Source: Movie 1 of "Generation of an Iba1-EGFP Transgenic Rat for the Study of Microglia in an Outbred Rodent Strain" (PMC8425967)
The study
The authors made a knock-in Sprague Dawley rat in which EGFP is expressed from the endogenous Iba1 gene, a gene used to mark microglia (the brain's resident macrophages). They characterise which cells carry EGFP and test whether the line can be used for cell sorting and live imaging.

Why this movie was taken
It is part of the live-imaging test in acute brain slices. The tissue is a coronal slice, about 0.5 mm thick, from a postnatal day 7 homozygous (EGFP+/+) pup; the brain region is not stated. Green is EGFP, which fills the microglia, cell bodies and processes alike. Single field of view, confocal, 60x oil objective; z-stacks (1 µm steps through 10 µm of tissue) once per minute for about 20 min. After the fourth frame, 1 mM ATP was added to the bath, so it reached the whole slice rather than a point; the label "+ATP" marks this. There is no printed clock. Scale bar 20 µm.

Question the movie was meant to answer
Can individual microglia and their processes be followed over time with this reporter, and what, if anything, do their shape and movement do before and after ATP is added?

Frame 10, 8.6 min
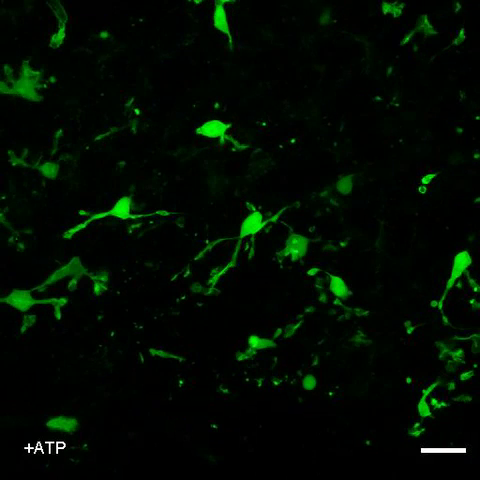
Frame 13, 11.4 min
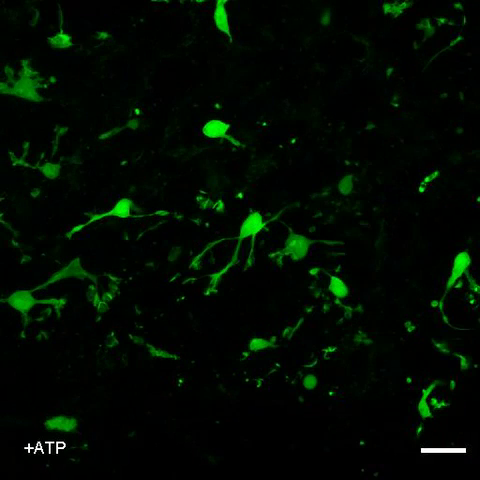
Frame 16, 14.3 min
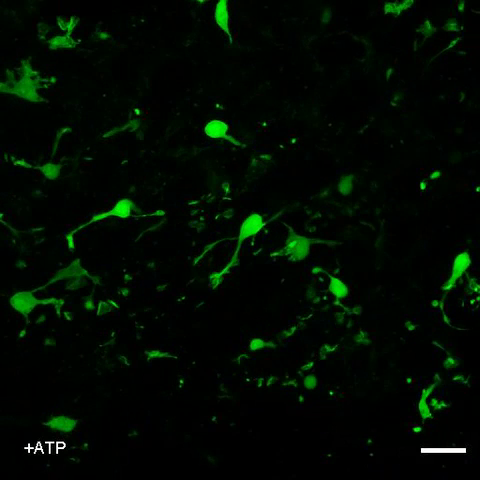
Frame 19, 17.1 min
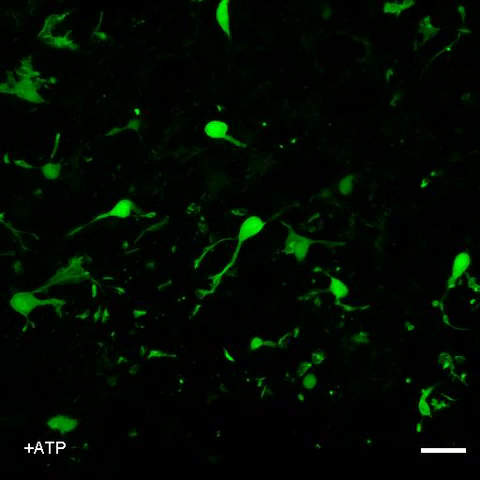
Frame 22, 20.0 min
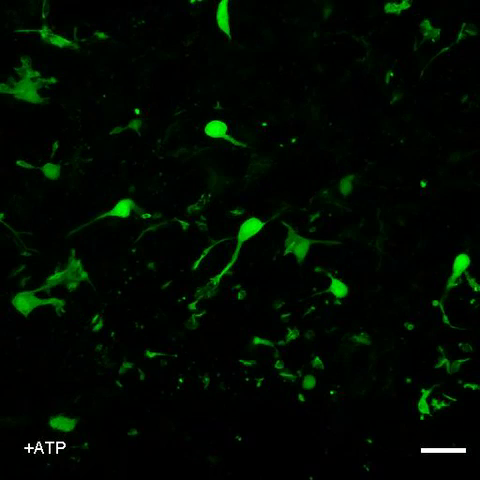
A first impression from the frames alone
Process tips fill a microglia-poor patch from several sides, a possible hidden local convergence. Seen: this patch holds very few EGFP-positive pieces at the start. After about 8.6 min plates appear along its margins and then further inside. They come from the triangular-sheet cell's side, from beyond the central cell's lower tip, and from the stubby cell's side. By 18-20 min, pieces beyond the central cell's lower ending lie well inside the formerly empty patch. My notes said there was no convergence on one point, but they judged the whole field. They did not measure inward movement around this patch. Established: microglial processes converge on focal ATP sources and lesions from surrounding cells, and bath ATP alone should give no direction. Inference: a damaged cell, a vessel or a local ATP-release or ATP-hydrolysis site in the patch could create a gradient. The simpler alternative is that empty tissue is the only place new tips can be seen. The cell right of the centre grows an arm away from the patch, so any such cue would be local.

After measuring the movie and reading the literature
A gap fills late, mainly from one cell
After ATP was washed over a slice of young rat brain, one of three suspected neighbouring microglia clearly grew into a nearby empty patch and a few pieces appeared on another edge in the last minutes, which is too little to show that processes were converging on a hidden target.

What would decide this cannot be run: there is no vehicle slice, dead-cell dye, vessel label, raw stack or second movie. And some of the late flow measurements go against my reading.

The first reader saw a microglia-poor patch, below the central cell and between the triangular-sheet cell and the stubby cell, filling from several sides after ATP, and suspected a hidden target.

Filling is real but late. A 13 µm disc stays near 0% until frame 16 and reaches 6.8% by frame 22, while the field is steady and dims. Of the three named sources, one makes a sustained advance: the central cell's tip, about 9 µm. The triangular cell's side is flat or recedes and its fan shows no inward motion (-0.12±0.11 µm/frame); the stubby cell's side makes a brief excursion. Plates multiply at similar times below the triangular cell, at lower left, above the central cell and around the boxed cell, so the patch is part of a widespread response. 70 of 421 empty centres have three or more advancing fronts, against two at this patch.

Against this, a test by time window found strong inward flow in frames 16-22: 0.37 µm/frame at the patch, exceeded by 0.9-3.8% of empty centres, depending on the comparison set, and 0.16 without the tip. In the wider gap to the right, 35 of 67 centres have three or more advancing sectors, and the best late flow exceeds all 113 non-overlapping windows. Frames 21-22 show new plates on the gap's upper edge and right margin. This rests on few pieces, varies in sign from frame to frame at the patch, and partly reflects plates appearing rather than travelling (inference). It was also found after choosing the region. It means that multi-edge entry at the very end cannot be dismissed, although no common end point is seen.

The paper shows this field in Fig. 7B, with late-coloured plates round many cells, and reports extending and retracting filopodia after ATP; the passages read make no claim about this patch. True convergence in slices is known for laser wounds and ATP pipettes (PMC5783715, PMC4379915). Bath ATP at 1 mM is argued to disrupt local gradients (PMC4881984).

Commitment: ordinary ATP-associated outgrowth, with one cell's tip entering the gap, about 70%. The convergence, its cause and any target are not shown.

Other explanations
1. Hidden local cue drawing processes from several cells: about 10%. For: late inward flow and multi-edge plates in the wider gap. Against: 2 of 3 named sources show no sustained advance or net inward plate motion, flow before frame 16 is not inward (-0.03 µm/frame in frames 9-16), and no common end point is reached by frame 22.
2. Cue sensed by the central cell alone: about 8%. For: its tip advances about 9 µm. Against: one tip cannot be told from undirected outgrowth; 1 mM bath ATP is argued to disrupt local ATP gradients (PMC4881984).
3. Visibility bias (new tips show only in empty tissue): about 7% as the whole explanation, probably contributing. Against: not every empty area fills. The round dark area at (303,248), 11.5 µm radius, stays nearly empty until frames 21-22 (1.8, 5.3%), and the top-middle area gains no plates.
4. Artefact of drift, focus or display: about 5%. Drift is under about 1 px, brightness falls, thresholds 20, 28 and 40 agree. Plates entering from outside the 10 µm stack cannot be excluded.

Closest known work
PMC8425967 (opened): same movie; reports ATP-evoked filopodia and process movement. Left over: the gap's filling was not measured there.
PMC5783715 (opened, passages; nearest for convergence): in hippocampal slices microglial processes converge on a laser lesion and on a pipette of 1 mM ATP. Same cell type and ligand; focal source instead of bath, and true multi-cell convergence.
PMC4379915 (opened, passages): convergence on an ATP puff in mouse slices, measured by fluorescence in a 10 µm circle and by tracks. Similar measure; focal stimulus.
PMC4881984 (opened, passages): organotypic slices in 1 mM ATP; cites earlier work in which bath ATP slowed extension to a lesion.
PMC6916289, PMC7769883, PMC10929239, PMC11208608: not opened, abstracts/openings only.
Nothing is left as an established new result. Searches: checks.

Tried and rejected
Coverage discs; sectors and fronts; equally empty discs at three thresholds (1-13% of other positions fill as much, 2-21% in the active band; overlapping); plate linking; TV-L1 flow with random centres, by time window, with and without the tip; window maxima.
Controls: injected drift of 0.5 px/frame raised the link measure from 0.16 to 0.66, above the 95th percentile; 0.25 gave 0.41, below it, so weaker drift could be missed. Flow recovered a 3 px shift. The sector score found 4-6 advancing sectors at 28 of 421 centres. A hoped-for real control failed: fan outward from its sheet 0.16±0.18 µm/frame. Only 2 links at the central tip.
Withdrawn: my first draft called multi-sided filling not real; checks make that too strong for the wider gap in the last frames.
Cannot be run: vehicle slices, dead-cell dye, vessel label, raw z-stacks, ATP analogue.

